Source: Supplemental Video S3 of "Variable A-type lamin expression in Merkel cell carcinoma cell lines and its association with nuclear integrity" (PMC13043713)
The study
The authors compare human Merkel cell carcinoma lines that carry Merkel cell polyomavirus (MKL-1, MKL-2) with lines that do not (MCC13, MCC26), looking at nuclear lamins, nuclear shape and the integrity of the nuclear envelope.

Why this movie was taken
It is part of the live imaging of nuclear envelope integrity. It shows virus-positive MKL-2 cells, which grow non-adherent, transfected with NLS-EYFP and filmed 24-48 h later. NLS-EYFP (green) is a fluorescent protein with a nuclear localization signal; it is held in the nucleus while the envelope is intact, and only transfected cells show it. Panels, left to right: differential interference contrast (DIC), fluorescence, and the two merged. Widefield inverted microscope, 20x/0.50 lens, one image per minute, 58 frames. The number at top left is the time in minutes from the start of recording (0 to 57). No scale bar is visible in the frames seen.

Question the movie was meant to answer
How do the NLS-EYFP signal and the appearance of the cells carrying it behave over about one hour?

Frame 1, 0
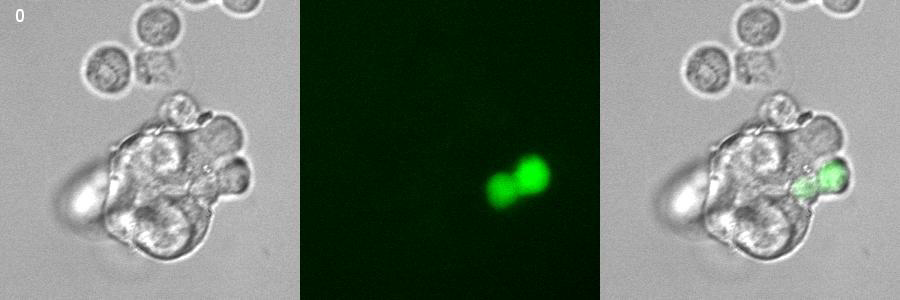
MKL-2 cells grow in suspension as rounded cells that stick to one another, and here a compact clump sits beside a few loose single cells. Each nucleus is bounded by a double membrane with pores, supported underneath by the lamin meshwork. Importins carry NLS-EYFP through the pores continuously, so a sealed envelope concentrates it in the nucleus. If the envelope tears, the protein should spill into the cytoplasm within minutes, then return as the hole is repaired and import resumes. Breakdown at mitosis or cell death would also release it, so the DIC view of the cell matters as much as the signal.

At the start, the reporter is confined to two smooth, rounded bodies side by side at the clump's margin, with little signal around them, as expected of nuclei holding their cargo. The brighter one lies in a rounded cell bulging from the edge and leaves a darker rim of that cell unlabelled; the dimmer one lies deeper in the clump. They are probably the nuclei of two neighbouring cells, perhaps sisters, with unequal reporter levels. A single lobed nucleus is less likely but not excluded, because widefield blur could create the apparent bridge between them. The other cells are unlabelled, so their envelopes cannot be judged.

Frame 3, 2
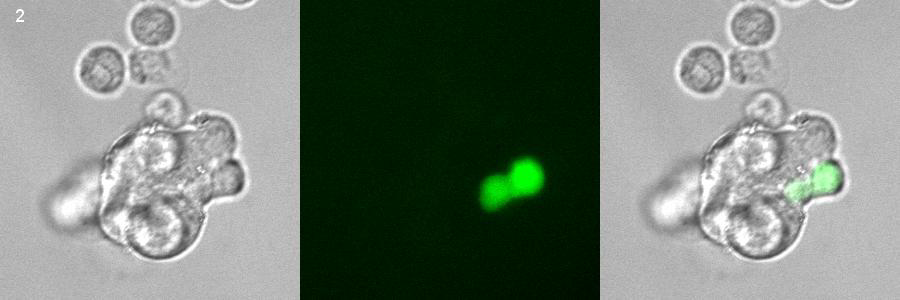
Both labelled bodies keep their NLS-EYFP, so there is no sign of envelope rupture in these two minutes. The reporter stays bright with smooth limits, and no haze spreads into the unlabelled rim of the bulging cell.

The dimmer body does change shape: round at first, it becomes slightly oblong, extending away from its brighter partner, which stays round. If it is a nucleus, it is probably being squeezed by shifting neighbours or turning to show a longer side. Its signal does not visibly drop as it deforms, which argues against a leak, though widefield blur could hide a small one. The connection between the bodies persists and still does not tell us whether they are two nuclei or one lobed one.

The clump is mechanically active too: the small cell perched on its upper edge shifts along the surface and changes outline, showing loose attachment. The sideways displacement shared by clump and loose cells is drift, not migration.

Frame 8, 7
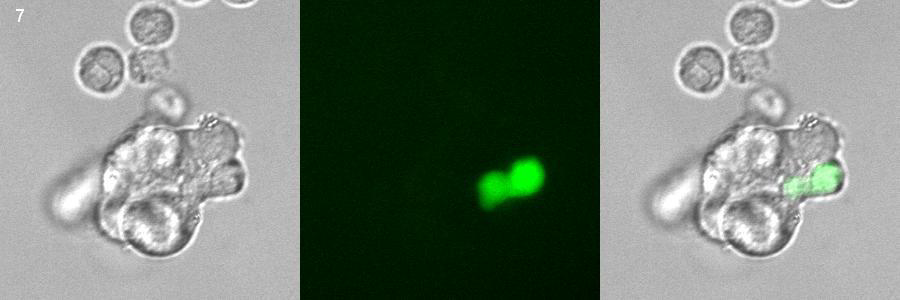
Both labelled bodies still hold their NLS-EYFP, so import and the envelope barrier are keeping up while the clump rearranges around them. The brighter body stays round and steady. The dimmer one keeps deforming: its oblong outline becomes blunter and more angular, flattened on the side facing the clump's interior and tapering at its lower end. It lies where the borders of the larger upper and lower cells converge, so neighbours pressing on it are a likely cause, although rotation or a focus shift could contribute. It shows no sudden dimming and no cytoplasmic haze, as expected if the envelope bends without tearing. The bridge persists through this reshaping, so one lobed nucleus remains possible.

The unlabelled cells reshape their surfaces within minutes. The small perched cell briefly becomes irregular around minute 5, then narrows, and the blurred cell on the opposite flank lengthens over the first few minutes. Cortical contraction or shifting adhesion could drive this, but rotation in suspension would look similar.

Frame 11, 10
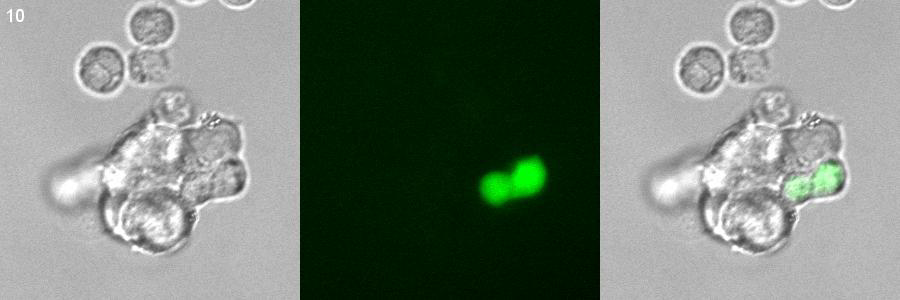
The dimmer labelled body springs back from its deformation without losing NLS-EYFP. Its tapered lower end draws in over minutes 8 and 9, and by minute 10 it is nearly round again. An intact nucleus whose lamina and chromatin recoil as neighbours ease off would do this, though a nucleus turning in a rolling cell could look the same. Its brighter partner now loses some of its roundness, becoming slightly angular toward the outer side of its cell. Neither body dims suddenly nor leaks a visible haze, so these modest shape changes still show no sign of rupture. The bridge persists, leaving one lobed nucleus possible.

The blurred flank cell swings outward around its contact with the clump, so it is probably tethered there rather than crawling. The small perched cell comes into sharper focus around minute 9, with a granular interior, so tumbling or height changes may explain part of its earlier reshaping, rather than cortical contraction.

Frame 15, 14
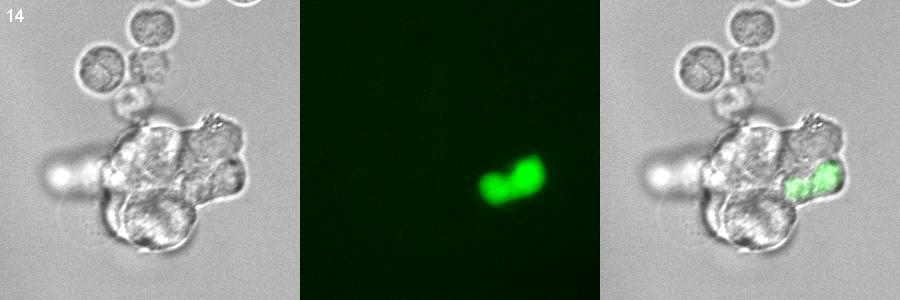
The labelled bodies keep their NLS-EYFP through another four minutes of reshaping, so nuclear import and retention still appear intact. The brighter body lengthens toward its partner, and the bridge fills in along their outer side, leaving a notch mainly on the side facing the upper cell. Two nuclei pressed closer or overlapping in depth would look like this, as would one lobed nucleus changing shape. Neither body dims clearly or spreads a haze into the cytoplasm.

The clump's weakly attached members move most. The small perched cell barely shifts until minute 11, then travels about its own diameter along the clump's upper edge, reaching the group of loose cells by minute 14. It blurs on the way and still seems to touch the clump, so it is probably rolling or swinging on a flexible adhesion; crawling would usually be slower. The blurred flank cell dips at minute 12, then swings level and shows two bright lobes. That may be one elongated cell or two overlapping cells, so division cannot be inferred.

As the flank cell swings away, a faint clear balloon holding a few granules becomes visible against the clump below it. It is probably an unlabelled cell that has already died with its membrane lifted off; because the flank cell covered this place earlier, when it ballooned is unknown.

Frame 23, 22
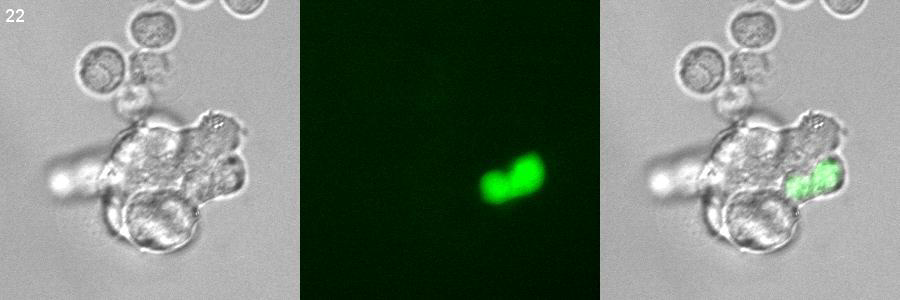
The two labelled bodies settle into a steadier state and keep their NLS-EYFP for another eight minutes, so import and the envelope barrier still appear intact. They remain bridged, with the notch facing the upper cell. The dimmer body becomes slightly blunter and the brighter one stays elongated, without a sudden loss of signal or cytoplasmic haze. This stable pairing fits two pressed or overlapping nuclei, or one lobed nucleus.

Around them the clump rearranges slowly. The unlabelled cell above the brighter body narrows and its irregular upper margin becomes smoother, while the large lower cell shows a rounder, clearer outline. Cortical tension could round these cells, but rotation or a change in height would look similar.

The flank cell dips at minute 15, rises by minute 17, then dips again, always pivoting at its base. This back-and-forth supports passive motion on a tether. The small perched cell stays beside the loose group, perhaps held by new contacts there.

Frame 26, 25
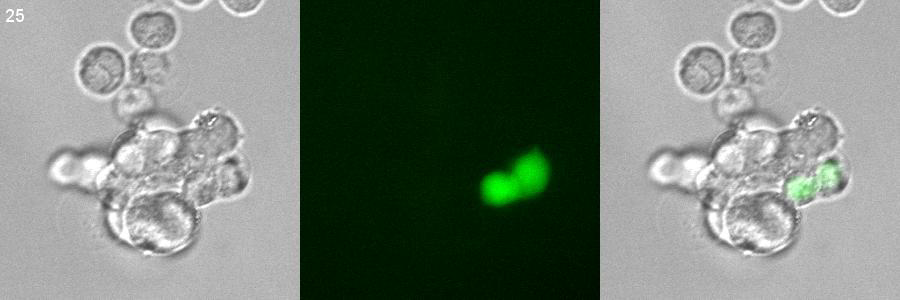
The outer labelled body, until now the brighter, begins to lose containment. Over minutes 23 to 25 its NLS-EYFP spreads outward toward the edge of its cell while its centre dims, and the signal extends into a small point on the side facing the upper cell. The inner body keeps its signal and is now the brighter of the two. The outer cell's total signal stays nearly constant as the labelled area widens, as expected if reporter moves from nucleus into cytoplasm while the plasma membrane still holds it. The nucleus had been bright enough to reach the display limit, so a small early loss could be hidden, and a swelling or flattening nucleus would also broaden the signal.

DIC shows that the whole cell is changing too. Its edge moves outward from minute 23, its bright refractile rim weakens, and by minute 25 a thin clear crescent separates from its body where the reporter forms the point. The point is therefore probably reporter entering this lifting margin, rather than a herniated nucleus. Water entry into a failing cell would explain the crescent.

The unequal dimming modestly favours two nuclei, because freely diffusing reporter should even out quickly within one lobed nucleus. The flank cell draws closer and its two lobes sharpen, probably by tilting on its tether.

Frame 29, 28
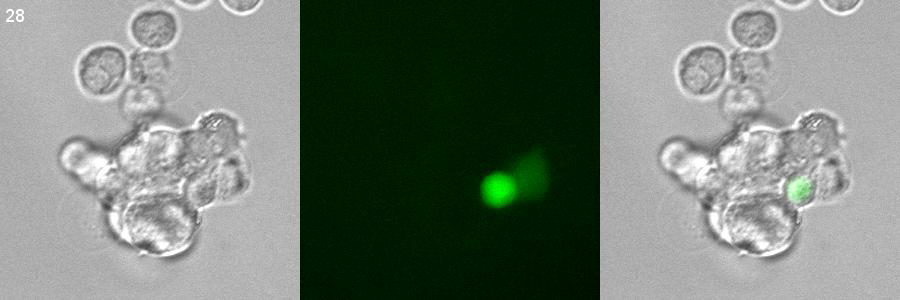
The outer labelled cell loses its concentrated NLS-EYFP and much of its total, the strongest evidence so far of failed containment. Its signal drops sharply by minute 26 and by minute 28 is roughly a third of its minute 25 level, while a weak, increasingly even haze takes on a wedge shape occupying much of the cell. Little of the earlier contrast between nucleus and cytoplasm remains. A torn envelope would do this, as would failed import in a dying cell, since a small fluorescent protein can slip out through nuclear pores once import stops.

Redistribution inside the cell should largely conserve total reporter, so a loss this large points to escape through a damaged plasma membrane as well; quenching in a changed internal environment could contribute. DIC supports a dying cell: its bright rim has faded, and the clear crescent first seen at minute 25 now runs around much of its free side as a faint lifted margin. Thus membrane lifting is already under way while the reporter disappears, although the cell keeps its place and does not fragment.

The inner nucleus stays bright and round, which argues against bleaching or a general focus loss. This divergence, with a separate outline around the inner cell, now strongly favours two nuclei in neighbouring cells.

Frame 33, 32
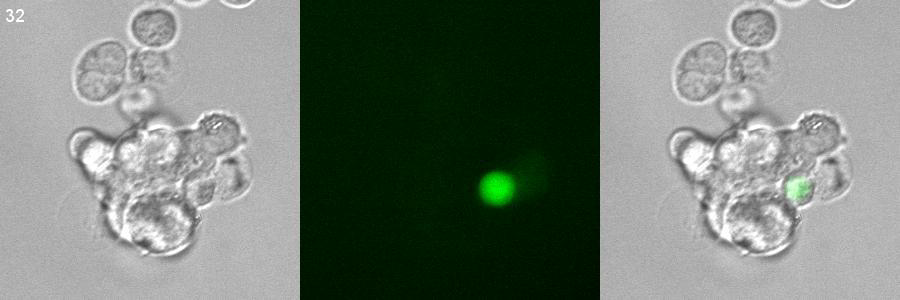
The outer labelled cell has lost nearly all of its NLS-EYFP: the wedge-shaped haze fades steadily from minute 28 and is barely detectable at minute 32. The fall in total signal, more than the absence of re-import, argues for leakage through the plasma membrane, since repair of a nuclear tear could take longer than these few minutes. EYFP is also dimmed by acid and chloride, so a changed internal environment could contribute. In DIC the faint lifted margin persists around the cell's free side and its refractile rim does not return, while the dark cell body inside it does not fragment. Its neighbour's nucleus stays bright, round and confined inside an unlabelled rim, so the failure is specific to one cell.

A second, unlabelled cell starts to fail in the loose group. From about minute 28 or 29 this body elongates and swells, and its dark, refractile interior pales, much as the labelled cell changed. The partition inside it was already visible in the first frame and simply becomes clearer as the body swells and pales, so there is no sign of a division taking place. Water entry diluting the cytoplasm is the likelier explanation, in a pair of attached cells or one cell with two large lobes.

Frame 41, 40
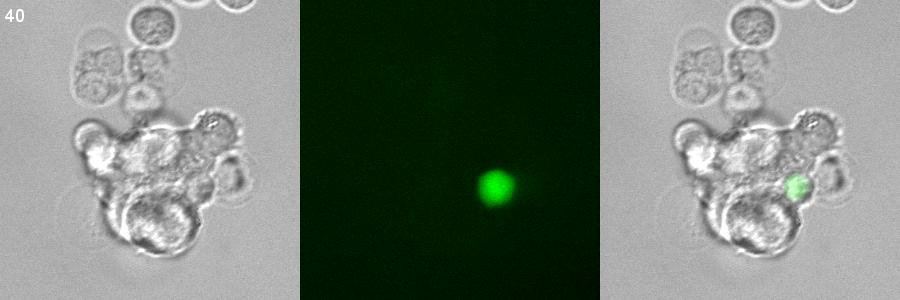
The outer labelled cell loses the last of its NLS-EYFP: the residual haze thins until it is essentially undetectable by about minute 39, and no nuclear signal returns. About fourteen minutes without re-import since the sharp drop argue against a repaired nuclear tear and favour lytic death, with reporter escaping across the plasma membrane. DIC agrees. The margin that had already lifted becomes fainter and pulls farther from the compact, dark inner body, and around minutes 39 and 40 it moves out quickly on the side away from the clump, as water entry would produce.

Its neighbour's nucleus keeps its reporter, staying bright and compact with only slight edge changes, so its envelope and import still appear intact.

The unlabelled two-lobed body in the loose group continues toward a similar end. It keeps lengthening and losing contrast, a clear cap separates from its upper end at about minutes 34 to 35, and by minute 37 this has become a distinct bubble that persists. Membrane ballooning with dilution of the cytoplasm would do this. Whether its lobes are two cells or two nuclei remains unclear.

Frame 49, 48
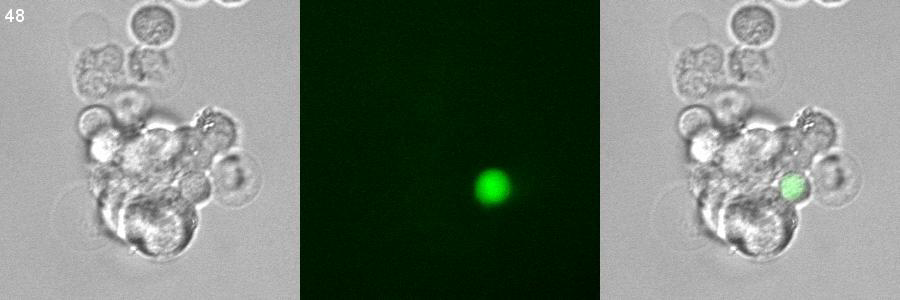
The cell that lost its NLS-EYFP now reaches its full balloon, which strengthens the case for lytic death. Its lifted margin expands quickly to about minute 44 and then nearly levels off through minute 48, leaving a clear, rounded balloon around a compact dark remnant, probably the collapsed nucleus and cell residue. Once a dying cell can no longer control its ions, water enters and lifts the membrane off the contents. This is the late, large phase of a swelling that began as the reporter first spread and faded. No nuclear signal returns.

The neighbouring labelled nucleus stays bright, round and confined inside a thin unlabelled rim, although its cell touches the dying one. Its envelope and import apparently still work, and there is no sign that the damage spreads.

The unlabelled two-lobed body continues a similar course: its bubble extends farther out and becomes fainter as the granular remnant shrinks and loses its smooth outline. Another faint balloon persists beside the clump's opposite flank, so membrane failure is probably not unique to the transfected cell.

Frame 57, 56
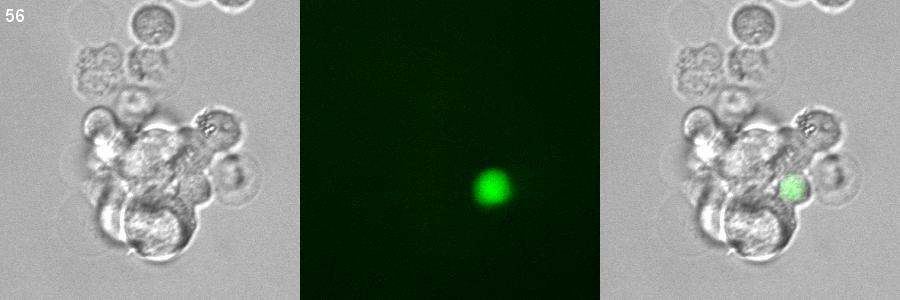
Another unlabelled cell appears to enter the ballooning stage of lytic death, this time on the clump flank opposite the cell that lost its NLS-EYFP. A faint clear bubble emerges beside a granular patch there around minute 50, is distinct by minute 52, then enlarges and grows fainter through minute 56. As before, water entry lifting a weakened membrane off its contents would explain this. The older balloon lies just below it, so several cells in this culture are probably failing independently; transfection stress, poor conditions or illumination could contribute, but the movie cannot tell which.

The dead labelled cell's balloon shows no further growth, suggesting that its swelling has finished. Its reporter never returns, so no repair or re-import is seen.

The surviving neighbour's nucleus still holds NLS-EYFP, round and bright with no cytoplasmic haze, about half an hour after its partner failed. The single loss recorded here is therefore best read as part of cell death. The brief spread of reporter before its total fell suggests that nuclear containment failed slightly before the plasma membrane let the protein out, but this order is not proven.

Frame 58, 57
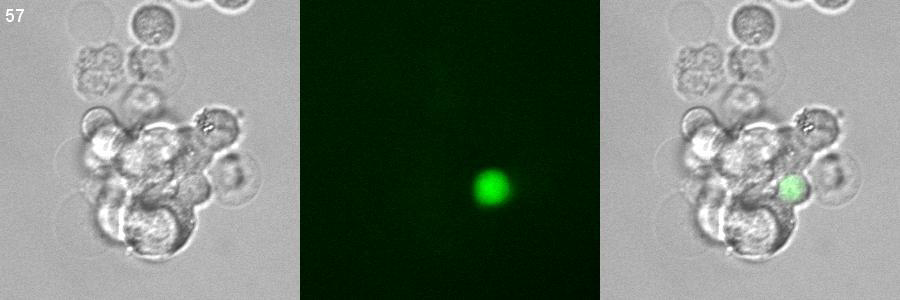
The surviving labelled nucleus ends the recording still holding its NLS-EYFP, round and bright inside a thin unlabelled rim, so import and retention persist beside the dead cell. That cell's balloon and remnant are essentially unchanged and no reporter returns. The newer balloon on the opposite flank looks slightly larger and fainter, as continued water entry would produce, though one minute is too short to be sure.

The clump's loosely held cells still shift: a bright rounded body beneath the upper flank cell moves inward, and the blurred cell above the clump slides sideways, probably by passive rolling. A smoother circular border appears within the large lower cell, perhaps its nucleus or an overlapping cell coming into focus.

Over the hour, one labelled nucleus stays intact while the other loses its reporter irreversibly in a cell that begins to swell and lift its margin at the same time, and balloons fully later. Without an independent membrane marker, the movie cannot prove whether the nuclear envelope or plasma membrane failed first.

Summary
MKL-2 cells grow as loosely adherent clumps. Importins concentrate NLS-EYFP in the nucleus, and an intact envelope retains it. Two apposed labelled nuclei, probably in neighbouring cells, hold their reporter through minute 22 while changing shape, perhaps squeezed by neighbours or turning. From minutes 23 to 25 the outer cell's reporter spreads toward the cell edge with little change in total, while the cell swells, loses its refractile rim and lifts a clear crescent. Its signal then drops sharply by minute 26, is about a third of its minute 25 level by 28, is barely detectable at 32 and is gone by about 39. It never returns. The lifted margin expands fastest from about minute 39 to 44 into a clear balloon around a compact remnant, as expected when water enters a dying cell. The inner nucleus stays bright and confined to minute 57. Unlabelled cells fail similarly: one body in the loose group swells and pales from about minute 28 and balloons by 37, another balloons on the opposite flank from around minute 50, and an older balloon there is visible by about minute 11. Loosely tethered cells roll or swing throughout.

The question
The movie answers the descriptive question clearly for two nuclei, but only partly as a test of envelope integrity. One nucleus retains NLS-EYFP for the whole hour (minutes 0 to 57). The other holds it until about minute 22, lets it spread by 25, loses most of it between 25 and 28, and never recovers. The authors' legend places rupture at minute 28; the decline is already well advanced then. In the companion MCC13 movie, a nucleus empties within about two minutes while its cell keeps most of the reporter, which is back in the nucleus roughly 13 minutes later. Here the cell loses the reporter altogether, so this is best read as lytic death that includes loss of nuclear containment. Two nuclei cannot give a rupture frequency, nor a comparison with virus-negative lines.

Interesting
First, reporter spread and the first membrane lifting begin together, within minutes 23 to 25, and loss from the cell follows. Nuclear containment may therefore fail slightly before the plasma membrane passes protein. I am moderately confident of this order, because display saturation could hide a small early loss, and less so of the cause: an envelope tear, or failed import letting a small protein diffuse out through pores. Confocal imaging of NLS-EYFP beside a larger NLS cargo, a cytosolic protein, a membrane-impermeant DNA dye and an envelope-hole marker such as BAF or cGAS would separate these. In the companion MKL-1 movie the reporter also spreads as the cell swells, but most of it stays inside, so the two membranes need not fail together.

Second, unlabelled cells balloon similarly, and a granular loose cell already has a faint balloon-like halo at minute 0. Death therefore probably does not require visible reporter expression, though transfection stress or light could contribute. Counts in untransfected and unilluminated cultures, with inhibitors of necroptosis, pyroptosis and apoptosis, would test this.

Third, the outer cell's reporter becomes pointed exactly where the clear crescent lifts. It is probably filling that margin rather than a nuclear herniation, although widefield imaging cannot exclude a bleb underneath. Fast three-dimensional imaging with labelled lamins, chromatin and plasma membrane would decide.

